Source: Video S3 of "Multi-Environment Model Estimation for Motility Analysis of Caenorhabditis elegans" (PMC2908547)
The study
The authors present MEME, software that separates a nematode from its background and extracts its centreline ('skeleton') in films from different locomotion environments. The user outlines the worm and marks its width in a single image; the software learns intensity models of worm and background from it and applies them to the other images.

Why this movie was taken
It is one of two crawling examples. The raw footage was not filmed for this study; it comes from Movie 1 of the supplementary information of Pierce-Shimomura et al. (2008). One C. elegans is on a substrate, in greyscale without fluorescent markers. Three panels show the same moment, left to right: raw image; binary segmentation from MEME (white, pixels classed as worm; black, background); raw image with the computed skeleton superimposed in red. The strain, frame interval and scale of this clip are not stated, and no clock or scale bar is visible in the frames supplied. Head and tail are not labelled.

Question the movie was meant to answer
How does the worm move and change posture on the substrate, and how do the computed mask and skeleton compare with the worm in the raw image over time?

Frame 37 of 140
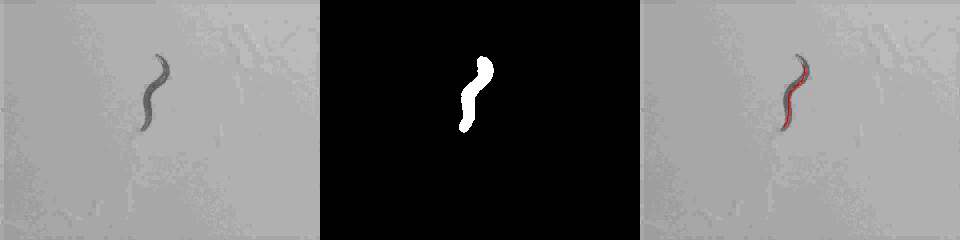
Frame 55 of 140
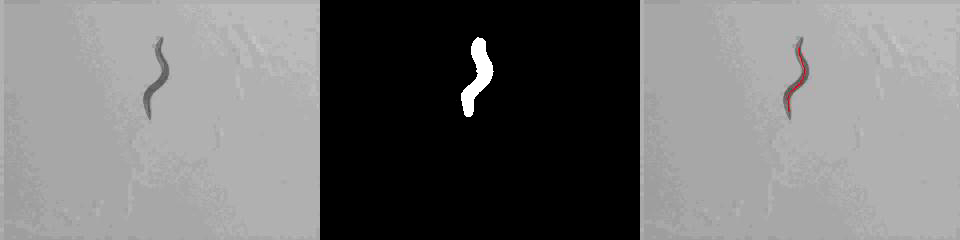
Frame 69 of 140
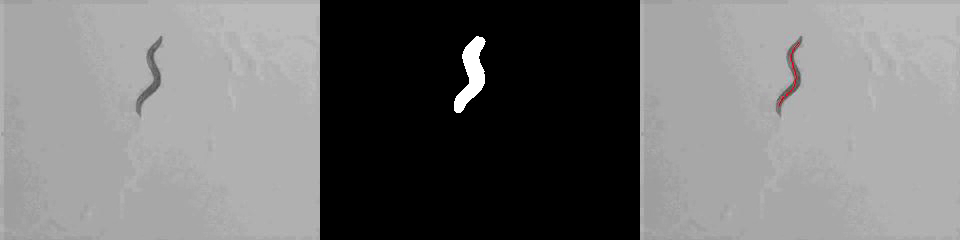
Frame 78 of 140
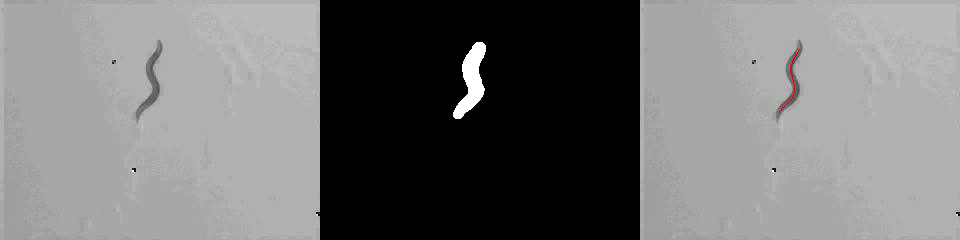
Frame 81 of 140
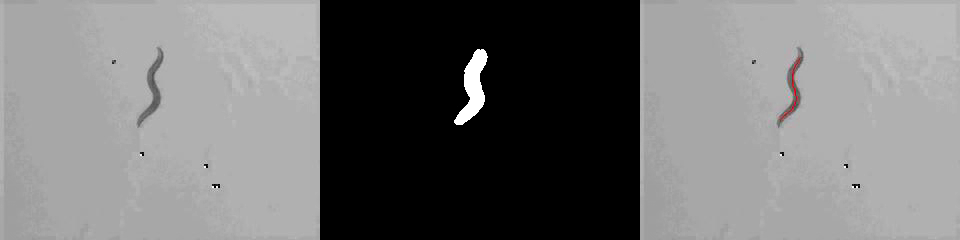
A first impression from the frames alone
A second head flexion occurs once per cycle, only on one side, and may prolong that half-cycle. Frames: in both half-cycles in which the leading tip is held toward the left of its heading, the hook opens (about 24-32 and 89-93) and then flexes again to the same side (about 35 and 95-98) before the main switch (about 40 and 101). The two re-flexions are about 60 frames apart, close to one full undulation. No comparable re-flexion is apparent in the opposite half-cycles, which are shorter (about 24-27 frames against about 35). Known: C. elegans head muscles can make small head-casts superimposed on the crawling wave. Inference: the extra flexion may be locked to the trunk wave and restricted to one side, and may delay the main head switch, so it could cause the unequal half-cycles. Only two occurrences are available.

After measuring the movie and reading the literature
Worm's extra head bends occur on both sides
In this one crawling worm, three of four complete head swings contain a small extra bend that dies out near the head; the extra bends occur on both sides, resemble known "head-casts", and whether they lengthen the swing was not tested.

The needed test of cause could not be run. Whether an extra head flexion delays the switch needs many cycles, a marked ventral side and silencing of head motor neurons; this clip offers four complete half-cycles of one worm, with no clock and no side label. The test of one-sidedness could be run, and it came out against the finding.

I traced the midline in all 140 frames and compared the front tenth with the neck. The first leftward event is real: the bend opens from 54 to about 10 degrees and returns to about 36 at frame 35. The second is marginal: the tip swings left, but relative to the neck the flexion is 3-7 degrees, and one of four definitions misses it. A third event, on the right, was overlooked: flexion at frame 52, opening at 56, flexion again at 61, depth 11-13 degrees, visible in magnified frames. Thus three of four half-cycles carry a re-flexion, two left and one right. No event is detected further back than 0.15 of body length, while the main bends continue.

Leftward half-cycles are longer: 35 and 35 frames against 29 and 23. Some of this fits the delay idea: all three half-cycles with a re-flexion outlast the one without, and left exceeds right at most body positions. Against it, the deep and the marginal leftward events sit in half-cycles of equal length, and at 0.40 of the body one pair reverses (30 left, 33 right). The worm also turns left by about 28 degrees, a possible but untested reason.

Of two other movies tracked, neither shows the one-sided pattern. Gelatin (S6) has a double peak in one of six half-cycles, or three of six on both sides with a shorter tip segment; agar (S2) has none in five. The detector misses most shallow dips, so absences are weak.

The source paper's passages, Figs 1, 6 and 8 and Table S1 do not report this. Kaplan et al. (PMC7014571) do describe the class: non-propagating head-casts, tied to the side and phase of the crawling bend and favoured in the longest cycles. Silencing SMD neurons reduced them without shortening the cycle, so longer cycles may allow head-casts rather than result from them.

Conclusion, for this worm only: extra head flexions are seen on both sides and most resemble known head-casts; one-sidedness is wrong and delay is untested here and opposed in print.

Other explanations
(1) One-sided re-flexion that delays the switch (the finding), about 4%. For: the largest event is left, left half-cycles are longer, and 3 re-flexed half-cycles outlast the 1 without. Against: RIGHT 1 is clear; LEFT 1 (about 26 deg) and LEFT 2 (3-7 deg) sit in half-cycles of equal length (35.1, 34.9). A two-sided delay is not excluded by this movie: n = 4 half-cycles, no perturbation. Kaplan et al. found that silencing SMD reduced head-casts without shortening the cycle.
(2) Noisy, stepwise head steering with no separate head-cast program, about 17%. For: small and variable depths, 1 marginal event. Against: LEFT 1 is far above noise.
(3) Tracking, compression or stage-motion artefact, about 4%. For: blocky compression; background motion rises at about frames 66-95, overlapping the dip of LEFT 2. Against: LEFT 1 and RIGHT 1 lie outside it, are found in all variants, and are visible.

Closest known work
Nearest: PMC7014571 (Kaplan et al., Neuron 2020), opened at targeted passages. Same: small non-propagating head bends during forward crawling, side tied to the propagated bend, restricted phase, commoner in long cycles. Differs: 427 dorsal and 194 ventral initial head-casts from 21 animals, SMD neurons identified, and evidence against lengthening of the cycle. Left as new here: nothing established; only three events in another lab's clip.
PMC8560089 (Ji et al., eLife 2021), opened at passages: bending slower than unbending within each half-cycle, a different asymmetry.
PMC6010301 (Yeon et al., PLoS Biol 2018), opened at passages: loss of SMDD or of trp-1 trp-2 gives ventral circling; re-flexions not mentioned in the passages read.
Pierce-Shimomura et al. 2008: searched for, not found, not opened.

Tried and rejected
First tracking pass discarded: crop clipped the head. A long run returned nothing, repeated smaller. First noise null invalid because its baseline kept the double peak, replaced. Duplicated frames: no near-zero frame difference in the main movie. Turning as a uniform cause of the duration difference: only partly consistent, since at 0.40 of body length the order reverses for one pair. S7 not tracked because the animal coils.

